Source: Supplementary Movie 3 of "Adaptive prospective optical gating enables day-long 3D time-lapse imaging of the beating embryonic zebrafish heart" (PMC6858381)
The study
The authors develop software that follows the beating heart of living zebrafish embryos in brightfield video and triggers light sheet fluorescence images at one chosen phase of the heartbeat, building 3D stacks for time-lapse.

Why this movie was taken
It is an explanatory animation of the method beside example fluorescence images, not a plain recording. Left: rows of heart icons stand for reference heartbeats, each a one-beat brightfield sequence; a vertical line marks the target phase; numbers count successive time-lapse points; boxes name processing steps (new reference frames, XY drift correction, weighted regression against earlier sequences). The caption uses blue for a new reference not yet aligned with earlier ones. Right: XY and YZ views, labelled heart muscle (green) and macrophages (red). The lines are probably myl7:GFP and mpeg1:mCherry, but the caption does not say; age, any injury and the stack interval are also not given. Scale bar 50 µm. No clock is printed.

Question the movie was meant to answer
How is the target phase set in each new reference heartbeat, and how do the heart muscle and macrophage images compare from stack to stack?

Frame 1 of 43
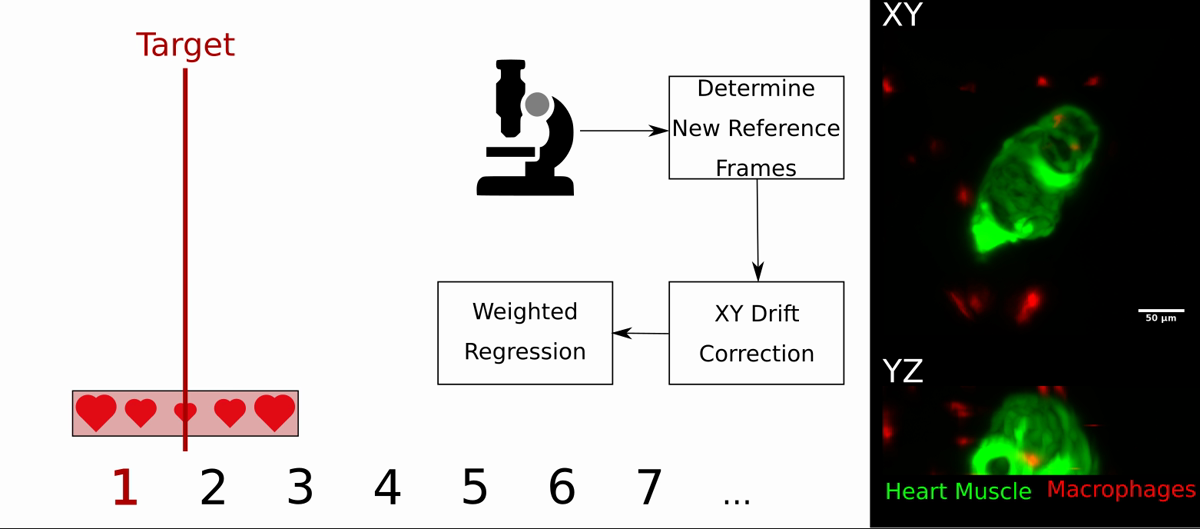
The embryonic zebrafish heart is a muscular pump whose cardiomyocytes contract in sequence, atrium then ventricle, usually two to three times a second at these stages. Each beat moves the walls by many micrometres, so a stack gathered over many beats makes anatomical sense only if every plane catches the muscle at the same point of its cycle. Contraction repeats closely from beat to beat, which makes this possible, but heart rate, growth and drift can alter the beat's appearance over hours. The experiment therefore tests whether one phase can be carried from each reference beat to the next.

At time point 1, the single reference beat is drawn from relaxed to contracted and back, with the target at the smallest heart; this is a symbol, not a measurement of systole. The labelled myocardium forms coherent hollow walls, with an intense band between a larger and a smaller compartment, probably near a chamber junction, consistent with planes gathered at matched phases. Macrophages, the embryo's mobile phagocytes, lie mostly scattered around the heart. The two views share one body axis, so cells can be matched between them. The macrophage that seems embedded in muscle in YZ is the one well beyond the larger compartment in XY, so it is outside the heart. Of the two over the smaller compartment, one lies at the shallow face of the stack, above the muscle; the other fills only a plane or two, as a cell swept past in the blood might. One stack cannot show migration.

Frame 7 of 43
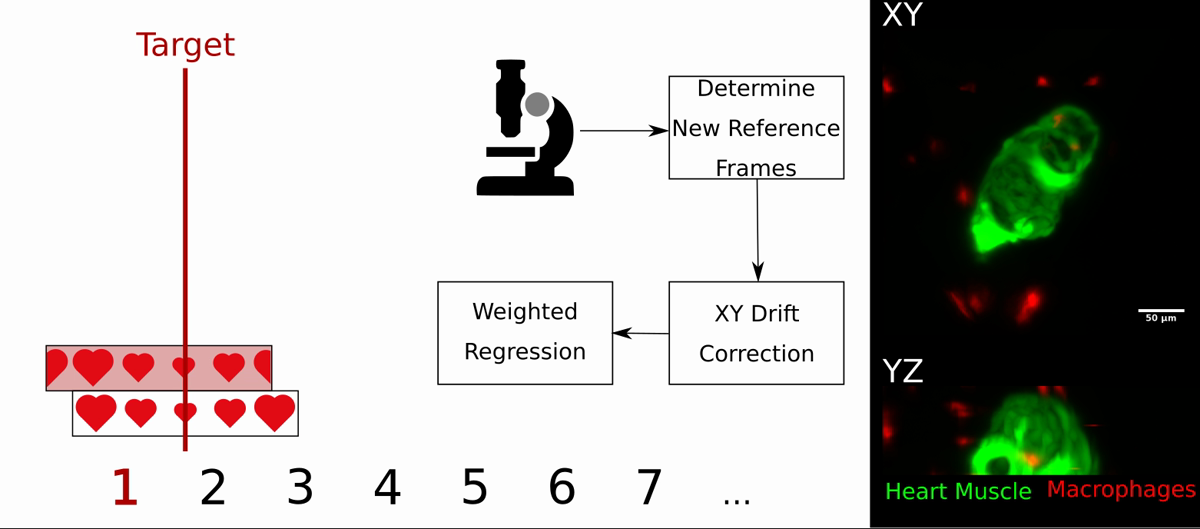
The heart goes on beating between stacks, and its cycle has no natural starting point: a brightfield recording can begin at any moment of filling or contraction. The second reference beat is drawn this way, cut partway through a relaxed heart, so its most contracted heart first lies well off the target. What lets the two beats be matched is the conserved order of wall shapes, from relaxed to contracted and back.

XY drift correction comes first and leaves the beat's phase offset unchanged. It presumably keeps bodily displacement of the embryo or heart from being mistaken for wall motion. The regression step then slides the new beat until its contracted heart meets the target, with only one earlier beat to compare against here.

The myocardium and macrophages are unchanged and the count is still 1, so this is the same stack held on screen. It shows neither stable heart shape nor stationary macrophages, and does not yet test the alignment.

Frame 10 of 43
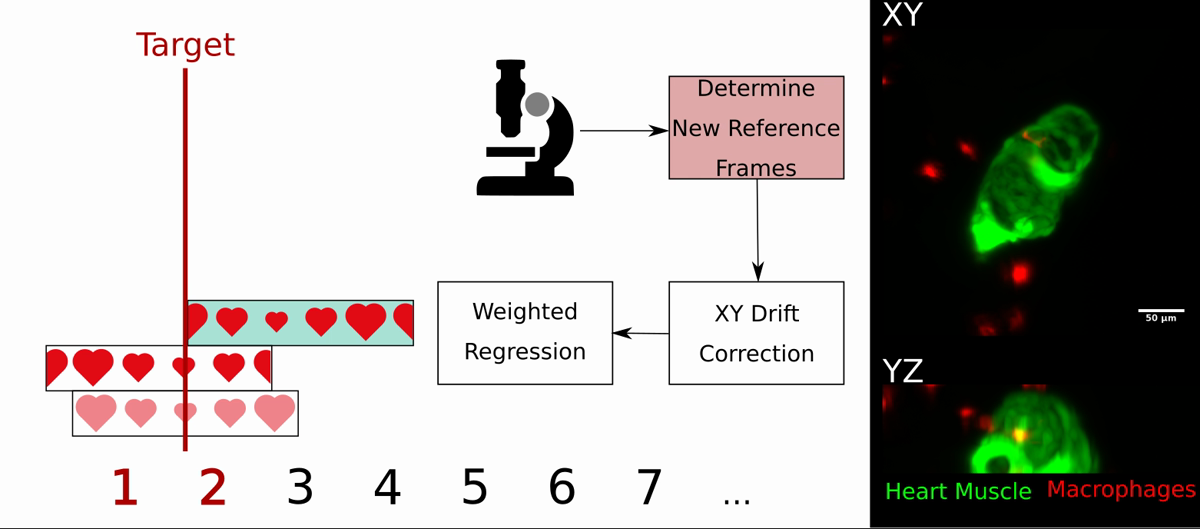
The macrophages have redistributed around a heart that looks almost unchanged, the first real comparison between stacks. At time point 2 the myocardium keeps its outline, bright junctional band and two compartments within a micrometre or two, as expected if the second beat was aligned to the same contraction phase; a sizeable phase error would probably have changed wall shape or chamber size. One matching pair cannot exclude small errors.

Macrophages beside and beyond the heart occupy new positions. One large cell now lies only about 30 µm beyond the larger compartment; because the two views share an axis, the bright overlap in YZ can be recognised as this cell, still outside the heart. The signal over the smaller compartment has changed from separate spots to a thin streak near its edge, at the shallow face of the stack, so it probably stretches over the heart's surface or the tissue just above. Macrophages crawl by remodelling actin, so migration and shape change are likely, but with an unknown interval individuals can be matched only tentatively, and some may have entered or left the displayed depth.

The third reference beat begins at the large, relaxed heart just before contraction, its contracted heart about two fifths of a cycle after the target and not yet aligned. The oldest beat fades, probably meaning less weight, since an older beat resembles a developing heart less well.

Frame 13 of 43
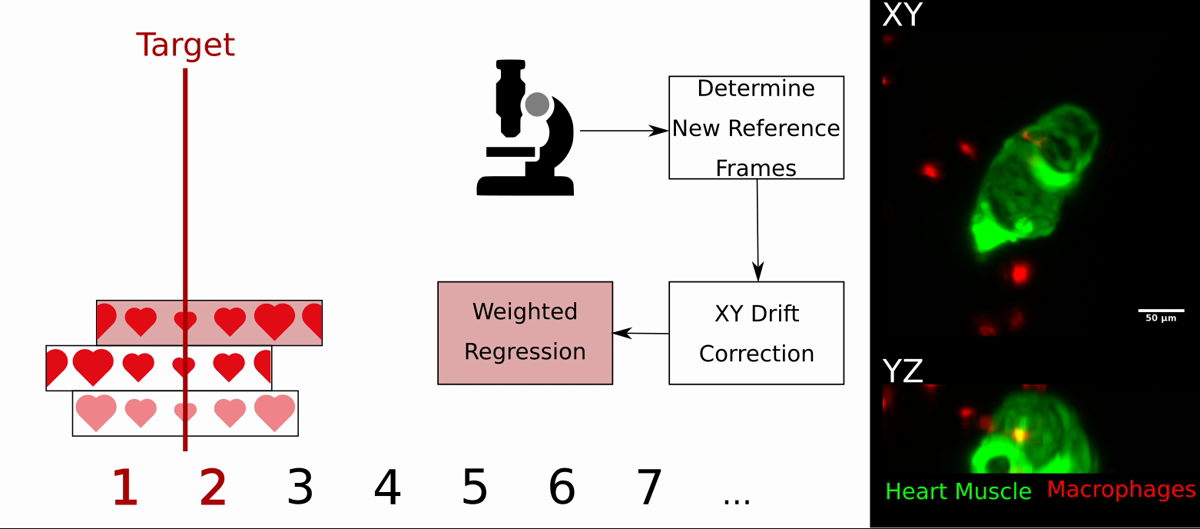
The third beat is now placed at the same point of the contraction cycle as the two before it: after drift correction, which again left its phase unchanged, the regression step brings its most contracted heart onto the target. This beat has two earlier ones to agree with. That matters because heart shape and rate can change slowly during development, and if each beat were matched only to the last, small phase errors could add up. The faded first beat probably still counts, with less weight, as a longer-term anchor.

In a real heart the atrium and ventricle contract in turn, so no moment has both chambers smallest; the match probably rests on the whole pattern of wall motion.

Myocardium and macrophages are unchanged with the count still at 2, so the same stack is being held and this alignment remains untested.

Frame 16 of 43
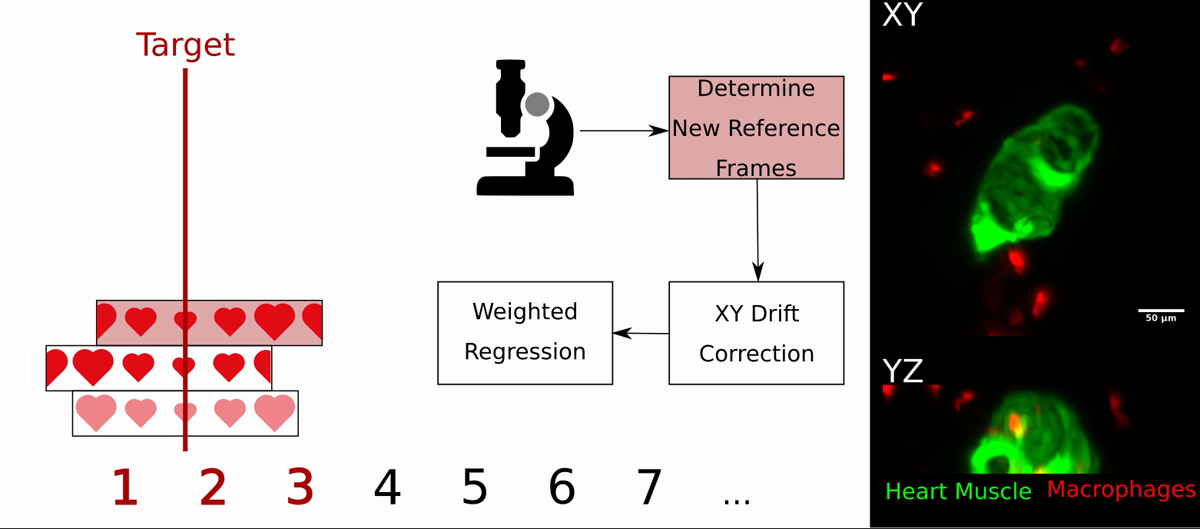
The macrophages have moved or changed shape again while the myocardium holds the same form, now across three stacks. At time point 3 the two compartments, bright junctional band and outer wall remain nearly where they were. This supports the third beat's alignment and suggests little growth over this interval, though a small constant phase error would look the same. A stable heart also means a different moment of contraction is unlikely to explain the macrophage changes.

A large macrophage now lies just off the end of the larger compartment, roughly 15 µm closer than the nearest candidate in the last stack, so one cell may be approaching the heart. Another beyond it is elongated, as polarised, crawling cells often are, while a compact macrophage beside the heart has shifted by only about 6 µm and may be resting there. Others have appeared farther away, beyond the smaller compartment. The streak over the smaller compartment has almost gone from XY. The YZ overlap with muscle is again only projection: at the shared position it matches the macrophage off the end of the larger compartment, which XY shows outside the muscle.

The next reference is being determined, but no fourth beat is drawn yet.

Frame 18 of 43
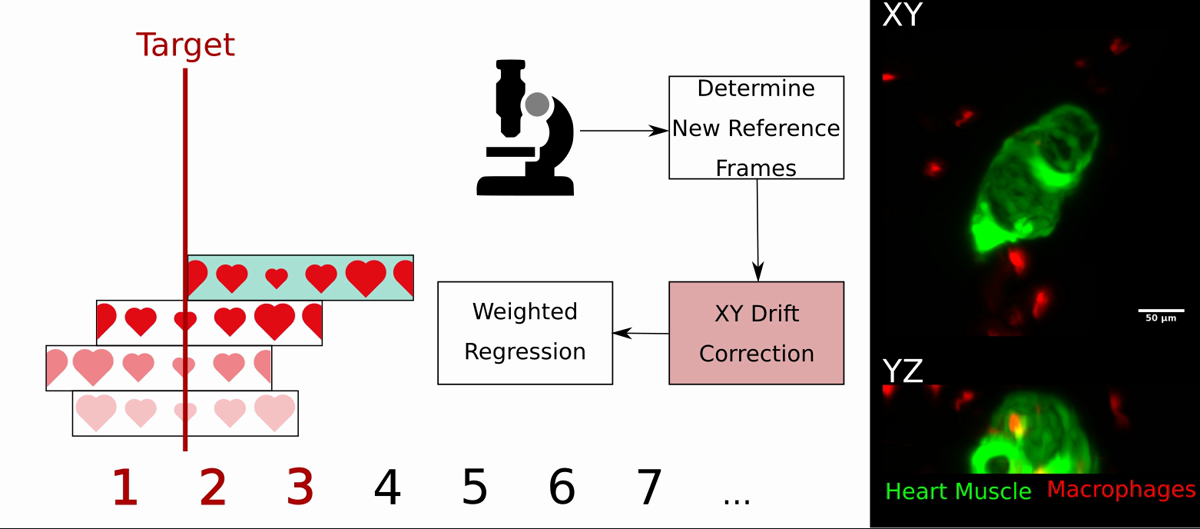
The fourth reference beat has been recorded but is not yet tied to the heart's contraction cycle. It opens on a large, relaxed heart, and its most contracted heart falls roughly two fifths of a cycle after the target. Drift correction is now active and again leaves that offset unchanged, as expected: a growing or shifting embryo carries the whole heart sideways, which says nothing about when its muscle contracts.

Triggering from this unaligned beat would catch the heart near the opposite part of its cycle. Because atrium and ventricle alternate, one chamber would probably look larger and the other smaller. That change could pass for growth or remodelling, and any macrophages resting on the wall would seem to move when only the muscle beneath them had.

The three earlier beats are now drawn at full, about half and about a quarter strength, newest to oldest, which strengthens the reading that recent beats count more while older ones still contribute. The myocardium and macrophages are the held stack from time point 3, so they add no new evidence.

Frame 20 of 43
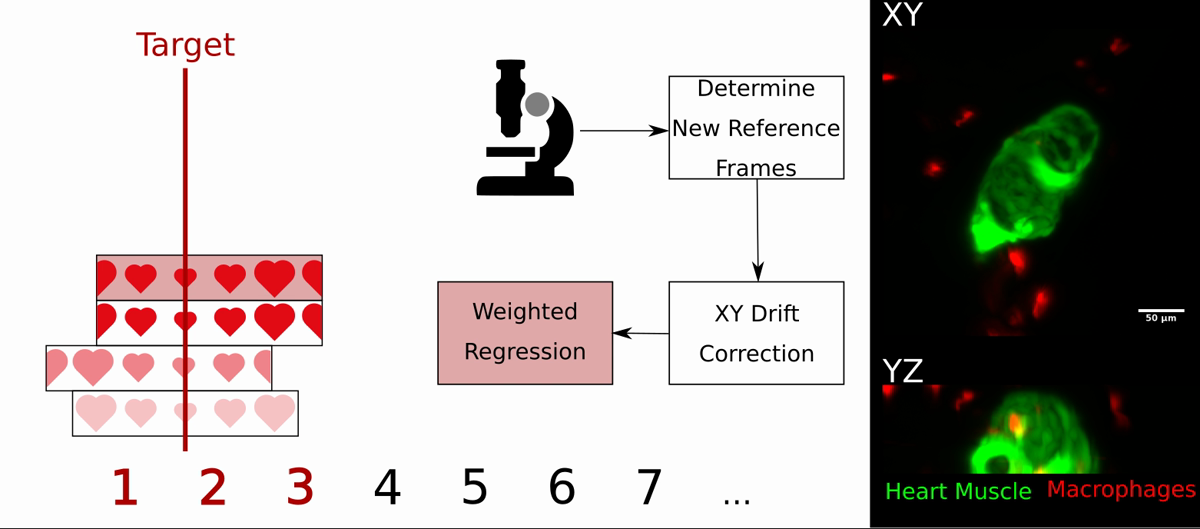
The fourth beat now meets the target at its most contracted heart, so the next stack can be triggered at the same moment of contraction as the earlier ones. The regression step shifts the whole beat by about two fifths of a cycle without changing its order or length. That is enough if the heart keeps its rhythm. In a real embryo, temperature or development can change the rate, and filling and contraction need not lengthen or shorten in proportion, so a shift that fits one phase may fit others less well. The equal-length beats drawn here leave that problem out. Three earlier beats now constrain the fit, so one atypical beat should matter less.

The count stays at 3, and the myocardium and macrophages are the held stack, so this alignment is untested.

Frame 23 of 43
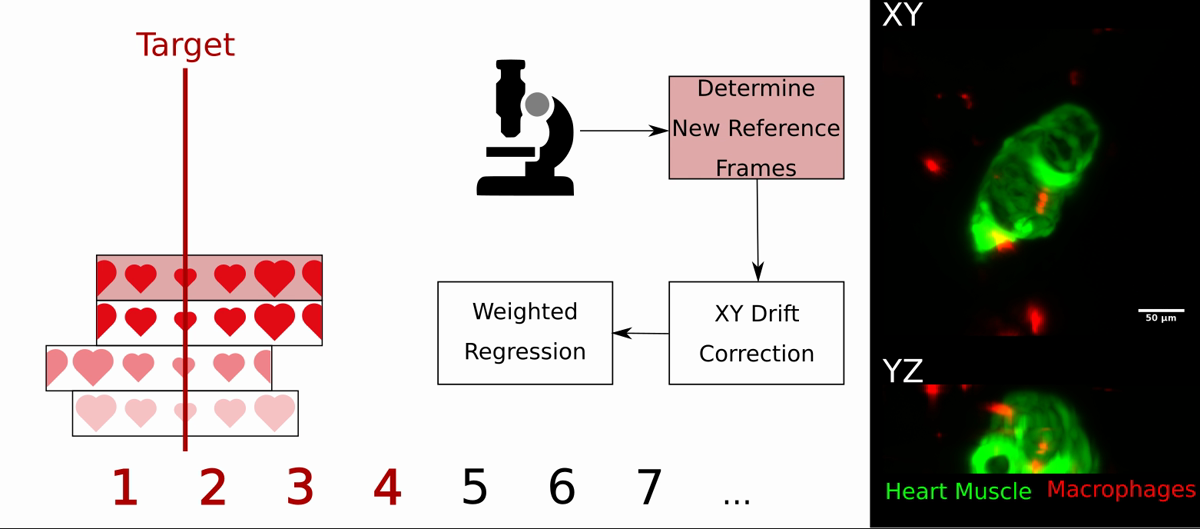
Macrophages now appear in closer association with the heart muscle, while the muscle keeps its form through a fourth stack. At time point 4 the outer wall, bright junctional band and both compartments are almost unchanged, which supports the fourth beat's alignment, so a phase error is unlikely to explain the new macrophage positions.

An elongated macrophage signal now overlaps the larger compartment near its side wall and, in YZ, falls inside the muscle's outline at mid-depth, so it may lie within the wall or the lumen. Another meets the bright tip of that compartment, where a macrophage lay just outside before. YZ places it near the muscle's shallow margin and XY shows part of it protruding, so it probably rests on the surface; it may be the same cell having crawled about 30 µm, but an exchange of cells between stacks would look the same. The deepest YZ signal belongs to a macrophage well beyond the heart and overlaps only by projection.

In injured zebrafish hearts macrophages are recruited to damage, but uninjured larvae also carry about two on the ventricle (PMC7604347). No injury is stated here, and routine patrolling could explain this. A new reference is being determined; no fifth beat is drawn yet.

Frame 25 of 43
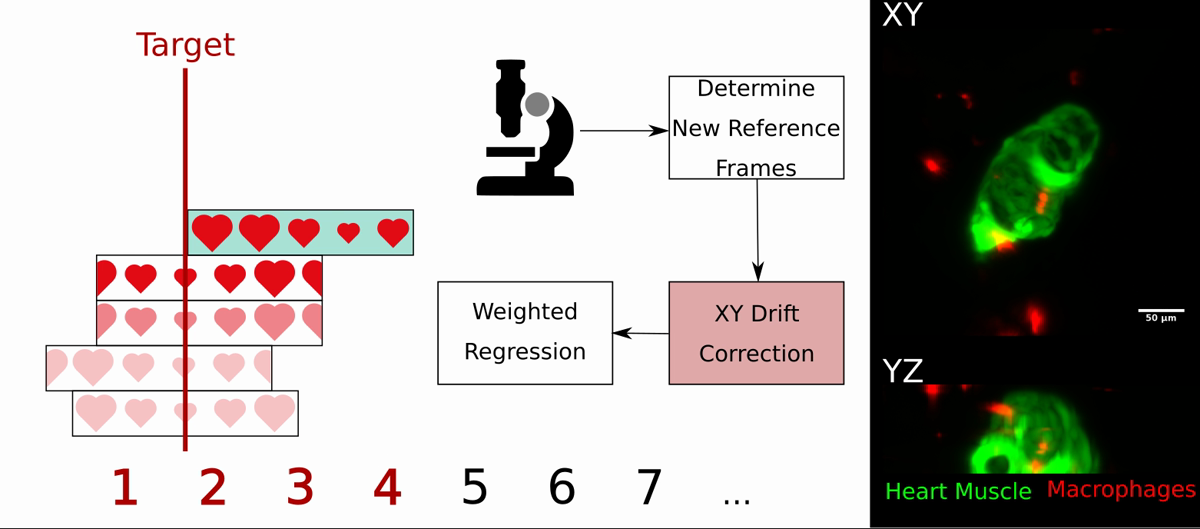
The heart supplies a fifth reference beat, recorded from yet another arbitrary point in its cycle. It opens on two large, relaxed hearts and reaches full contraction only about seven tenths of a cycle after the target. Because the beat repeats, that is equivalent to being about three tenths early, so this offset describes when recording began, not a delay in contraction. Drift correction is now active and again leaves the phase unchanged.

Overall size alone could not align this beat: a half-contracted heart occurs once while emptying and again while filling, as the medium icons flanking the smallest one show. The order of wall positions, and in a real heart which chamber is shrinking, probably separates the two.

The two oldest beats now look equally faint, so the age-related fading I described may level off, perhaps keeping a small long-term influence. Myocardium and macrophages are still the held stack from time point 4, adding no evidence about migration or alignment.

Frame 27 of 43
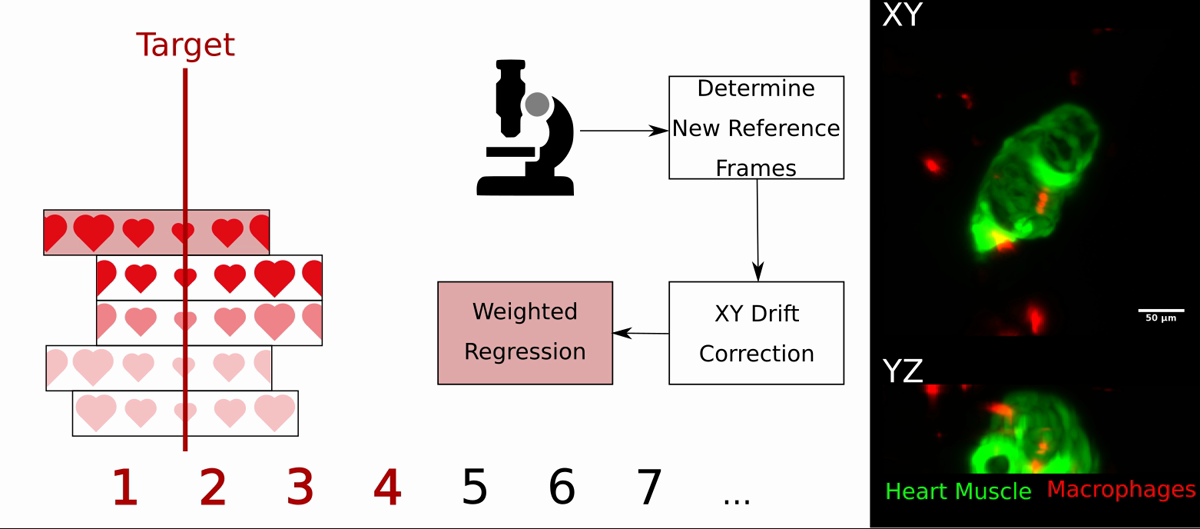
The fifth beat now meets the target at its most contracted heart, with four earlier beats to fit against. The contracted heart is carried about seven tenths of a cycle, the longest slide drawn so far, but because the beat repeats this equals only about three tenths the other way, a smaller phase error than in the earlier beats. The regression step is active before the beat moves, and the match then appears in a single jump. The relaxed heart that opened the beat is now split between its two ends, while filling, contraction and refilling keep their order. This works because a regular heart returns to nearly the same shape each cycle, so the end of one beat can stand for the start of the next; an irregular beat would leave a mismatch at that join.

If the real target is also near peak contraction of one chamber, that wall is almost stationary as it reverses, so a small timing error would hardly move it. The steady myocardium in earlier stacks may therefore hide small errors.

Myocardium and macrophages remain the held stack from time point 4, so this alignment is untested.

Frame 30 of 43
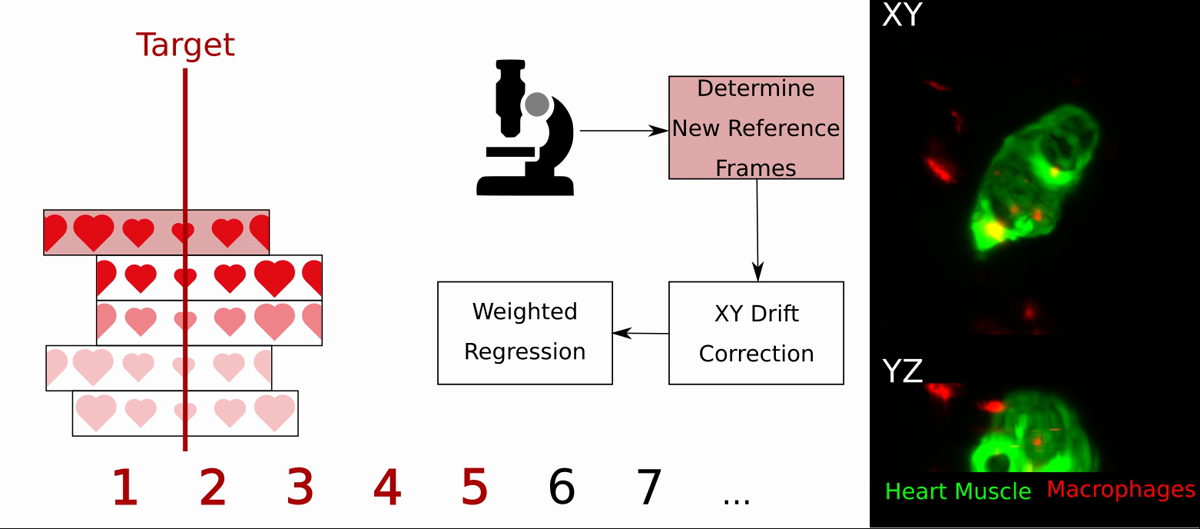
The macrophages have redistributed again while the heart muscle holds its form, in a fifth stack at time point 5. The outer wall, junctional band and both compartments are nearly unchanged, so the fifth beat's alignment also gave a matching heart, and a change of contraction phase is unlikely to explain the macrophage differences.

At the tip of the larger compartment, macrophage signal overlaps muscle fully in XY, but in YZ it lies just shallower than the muscle and clear of it. The cell is therefore probably on or above the outer surface, not within the wall. Beside the heart, a macrophage that was compact now looks elongated, as crawling cells often do.

Small spots replace the elongated signal inside the larger compartment, and a new spot overlaps the junctional band. The band spot and one of the compartment spots are round and about 10 µm across in XY, yet match streaks only about 2 µm deep in YZ. A resting cell should span several planes, so these are probably cells moving fast enough to be caught in only one, as in flowing blood. The other compartment spot spans more depth and could be the earlier elongated cell, shifted and rounded.

A sixth reference is being determined but not yet drawn.

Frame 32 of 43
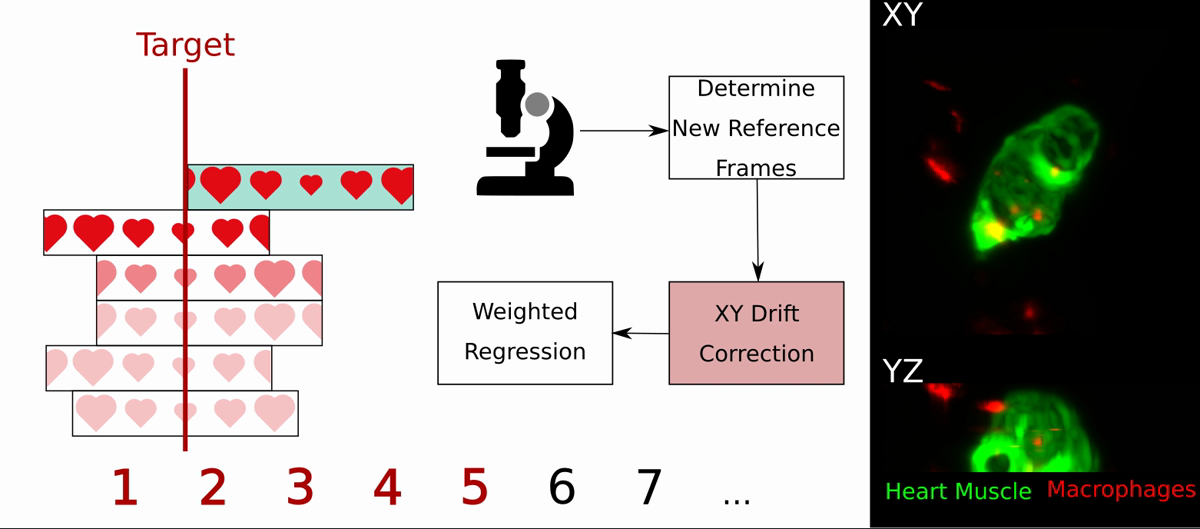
The heart supplies a sixth reference beat, recorded almost half a cycle out of step with the earlier ones. Its most contracted heart falls just over half a cycle after the target, where the heart is instead relaxed and refilled. Counted the shorter way round the cycle, no earlier beat began so close to opposite phase.

Near-opposite phase matters because atrium and ventricle alternate. Triggering from this unaligned beat would probably catch the other chamber contracted, altering the myocardium's shape conspicuously, so the next stack should be a sensitive check on gross misalignment.

Drift correction is now active and again leaves the offset unchanged. The three oldest beats look equally faint, supporting a levelling of weight that keeps earlier heart shapes as an anchor. Myocardium and macrophages remain the held stack from time point 5, so they say nothing new about migration.

